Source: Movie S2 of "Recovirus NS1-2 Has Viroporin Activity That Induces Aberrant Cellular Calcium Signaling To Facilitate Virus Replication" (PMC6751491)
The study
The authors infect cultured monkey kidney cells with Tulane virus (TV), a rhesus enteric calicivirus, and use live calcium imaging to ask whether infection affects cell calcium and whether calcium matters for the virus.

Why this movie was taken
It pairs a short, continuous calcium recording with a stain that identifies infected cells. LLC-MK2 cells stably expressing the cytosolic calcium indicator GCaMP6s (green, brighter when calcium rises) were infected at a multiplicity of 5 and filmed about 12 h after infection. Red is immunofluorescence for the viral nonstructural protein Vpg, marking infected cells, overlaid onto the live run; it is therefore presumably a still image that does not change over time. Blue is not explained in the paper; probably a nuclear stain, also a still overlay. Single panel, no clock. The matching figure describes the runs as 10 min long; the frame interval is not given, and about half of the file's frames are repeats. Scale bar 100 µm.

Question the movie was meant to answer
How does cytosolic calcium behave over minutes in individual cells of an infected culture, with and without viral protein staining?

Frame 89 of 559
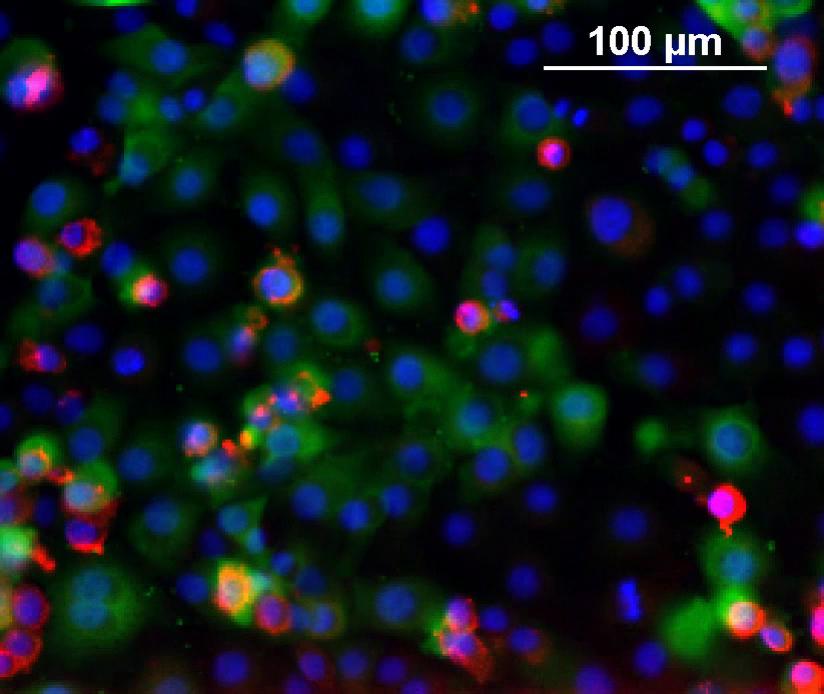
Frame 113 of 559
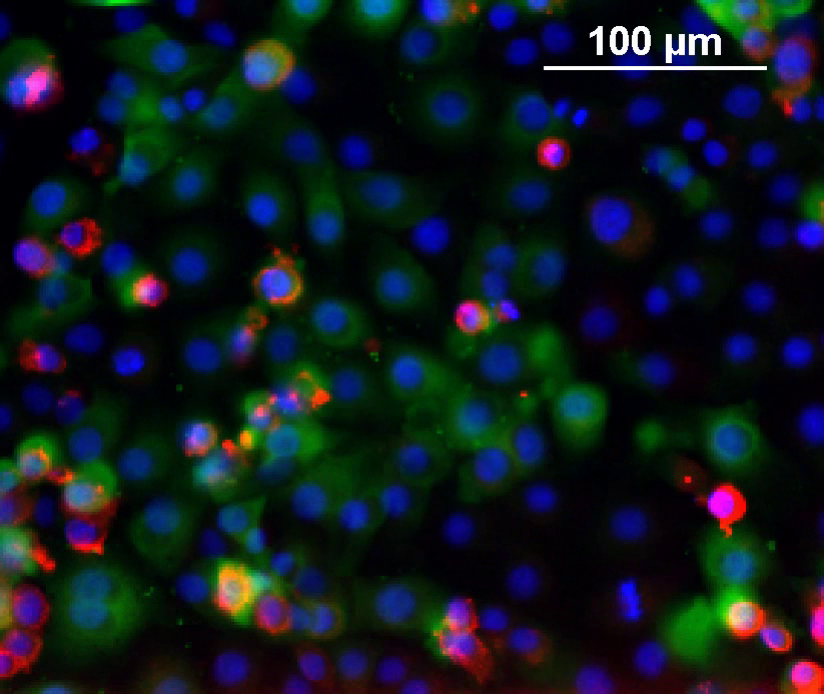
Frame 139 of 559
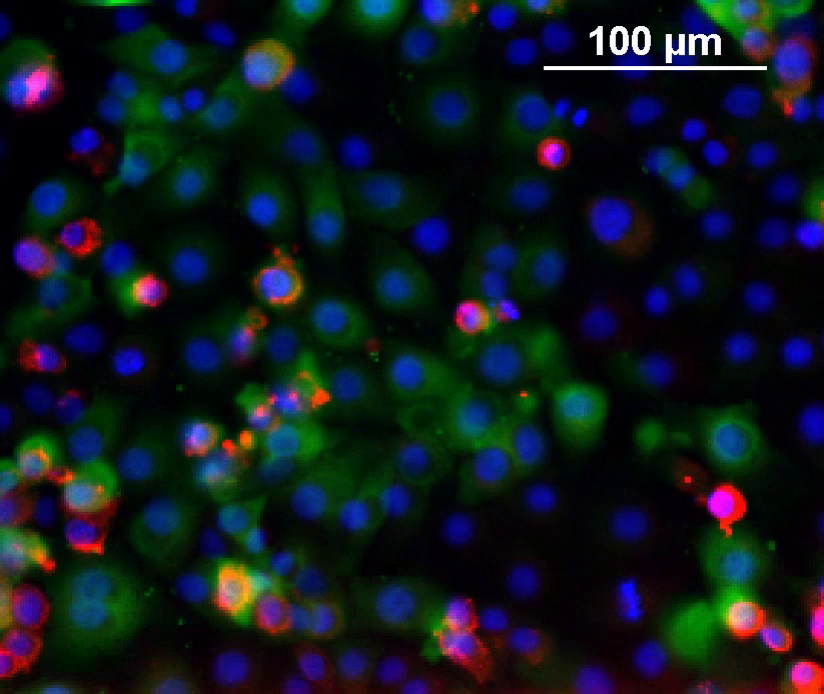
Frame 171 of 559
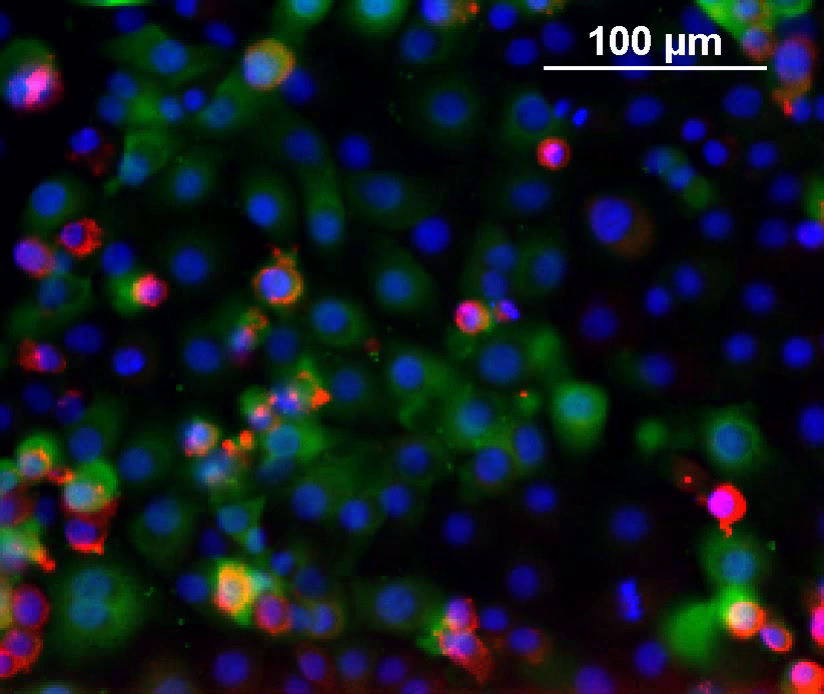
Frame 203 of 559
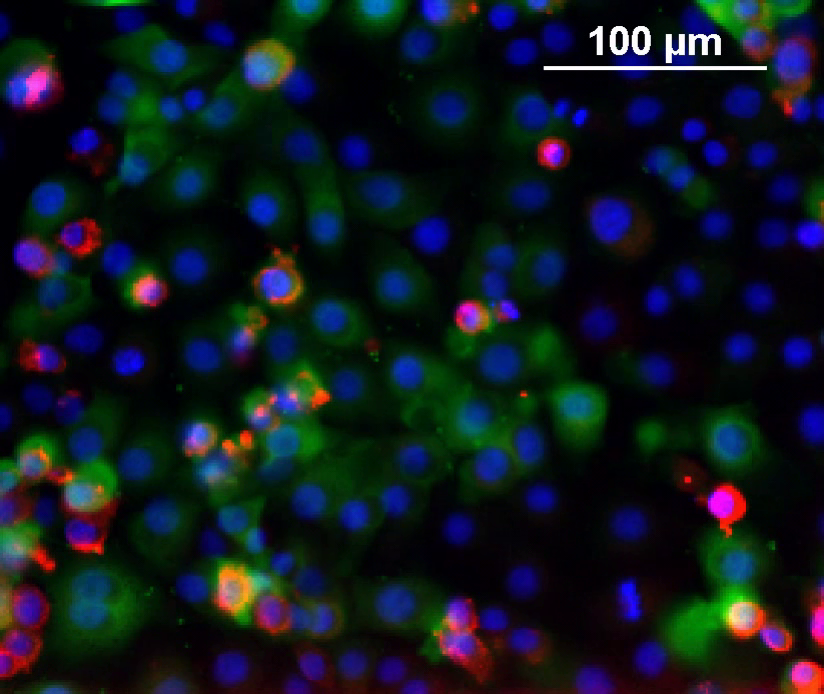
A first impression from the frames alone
A Vpg-rich fragment repeatedly inflates an indicator-bright bleb and fades without shrinking. A spot over the fragment inflates to a smooth oval within about ten frames near 76–89, stays bright to about 113 and fades by 139. It inflates again from about 318 to 333 with GCaMP6s several times the earlier level, then dims while keeping its size, and partly refills near 520. The fragment has no obvious nucleus of its own. Repeated swelling means pressure and resealing still work there. Fading at constant size argues against simple drainage and fits calcium falling inside the bleb. Calcium entry into expanding blebs is known in another cell line (PMC7817837). If the fragment is detached, viral-protein-bearing cytoplasm may keep its own calcium and contractile cycle; if it is attached, it is a preferred bleb site.

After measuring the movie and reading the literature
Infected-cell bleb fills bright, dims, then shrinks
Beside one spot rich in viral protein, a 9–10 µm bubble of cytoplasm twice swelled within seconds with a bright calcium indicator, lost about 40% of that brightness before its outline shrank much, and then retracted, which is ordinary bleb behaviour seen here in a virus-infected culture.

Three things cannot be tested in this movie: whether the fade is calcium or thickness (no volume dye), whether the fragment is attached (no z-stack), and whether infection matters (no mock run at this speed).

Cells that are contracting or dying push out blebs: the membrane tears off its actin cortex, cytoplasm rushes in, the cortex re-forms and the bleb is pulled back. The reader saw a Vpg-rich fragment doing this with an odd twist, fading without shrinking.

The bleb is real. Over and just above a static red spot, a smooth green oval inflates at frame 77 and again at 317, going from 10 to 90% of its brightness in 6–7 file frames and reaching 9–10 µm across. If the run lasts ten minutes, that is about seven seconds. Peak brightness is the same both times; the second only starts from a darker base. The refill near 520 is weak, displaced and mixed with a neighbouring bleb.

The twist is half right. In 2 of 2 clear events, brightness falls to 60% of peak while the outline is still 92–94% of its largest area. The bleb then shrinks, in the second event from 344 px at frame 370 to 104 at 430. The same fit on neighbouring blebs did not show this as a rule: 5 of 13 kept 90% of their area, 6 of 13 were at 60% or less, with poor fits. So the order is claimed for this site only.

Bleaching is too slow, the signal is unsaturated, and the edge does not blur. Falling calcium is the likeliest cause of the early fade, but the first bleb's profile also becomes domed, so thinning may contribute.

The fragment shows no nuclear stain of its own, and red grades from it towards the lower cell. A bleb on that cell's far side rose nearly together in both clear events, but only 2 of its 8 rises match and the chance level is 2–19% depending on tolerance. Attachment is somewhat favoured, not shown; a projected bleb or a detached fragment remains possible.

The source paper's searched text does not mention blebs, and no Fig. 1G arrow marks this fragment. The kinetics match published GCaMP6s work in DLD1 cells (PMC13083957; PMC7817837); norovirus blebbing and blebbing nucleus-free fragments are also known.

Verdict: a known bleb cycle in a new setting. By inference, since the long-run spike counts use raw fluorescence rises above 5%, a fixed ROI over such a site could count a bleb as a spike; I did not show that this happened.

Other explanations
1. Thickness loss: the bleb thins in z under a near-constant outline. For: widefield sums height; event 1 profile domes (flatness 0.78 at f125) and event 2 by f370 (0.84). Against: profile stays flat through much of the event 2 fade. About 30% as main cause; can coexist.
2. Indicator leak or mixing with dim cytoplasm. For: no reference dye. Against: the site refills to the same peak about 245 frames later. About 8%.
3. Out-of-focus lobe of the right-hand bright cell over a static stain. For: the stain is a later still. Against: no matching signal (r -0.11), sharp edge. About 5%. A bleb of the upper-group cell (nucleus near 262, 418; r 0.35, best-lag p 0.013 at lag -15) merely projected over the red spot: about 25%; still a bleb.
4. Detached, autonomously blebbing fragment. For: blue 3–10 over most of the fragment against 100–140 over the right-hand nucleus, so no own nucleus seen; synchrony with the lower cell is not secure. Against: graded red continuity, though that is blurred widefield stain. About 15%.
5. Bleaching, saturation or compression artefact: below 2%.

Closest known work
NEAREST: PMC13083957 (opened), GCaMP6s with RFP in DLD1 blebs: maximum volume reached rapidly, then steady shrinkage; calcium signal raised in expanding blebs and plotted against bleb volume. Same: indicator and cycle. Differs: uninfected cells, volume control.
PMC7817837 (opened), same group: calcium raised in expansion, lower in retraction, dependent on store-operated entry.
PMC2753316 (opened): murine norovirus causes blebbing and apoptotic-like bodies in RAW cells. Differs: no calcium signal in the passages read, other virus.
PMC11906356 (opened): nucleus-free blebbisomes keep blebbing after release from a nanotube. PMC4552846 (opened): anucleate fragments bleb repeatedly. Both relevant only if the fragment is detached.
PMC7210108 (abstract only): influenza apoptotic bodies carry viral protein.
LEFT AS NEW: only the setting, one site with 2 clear cycles beside Vpg stain in a Tulane virus culture. Searches 22, 23, 29, 30 returned no paper on calcium inside blebs of calicivirus-infected cells; a limited search.

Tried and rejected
First ROIs were about 15 px too low; corrected in a check. Fits below amplitude about 30 (f165–310, f440 onward) were not used. A field-wide detector found 133 fast-rise spots, 117 within 20 px of red; no density-matched control, and its median area ratio of 1.02 mixes blebs and cell flashes, so neither is used. Testing whether dim-before-shrink is general: 5 of 13 neighbouring events at 90% area or more, 6 of 13 at 60% or less, fits poor; generality rejected. Testing synchrony with the lower cell's other bleb: p 0.024–0.19, 2 of 8 of its rises matched at tolerances up to 10 frames; rejected as firm evidence of attachment. S5 screened, cell-scale flashes only.

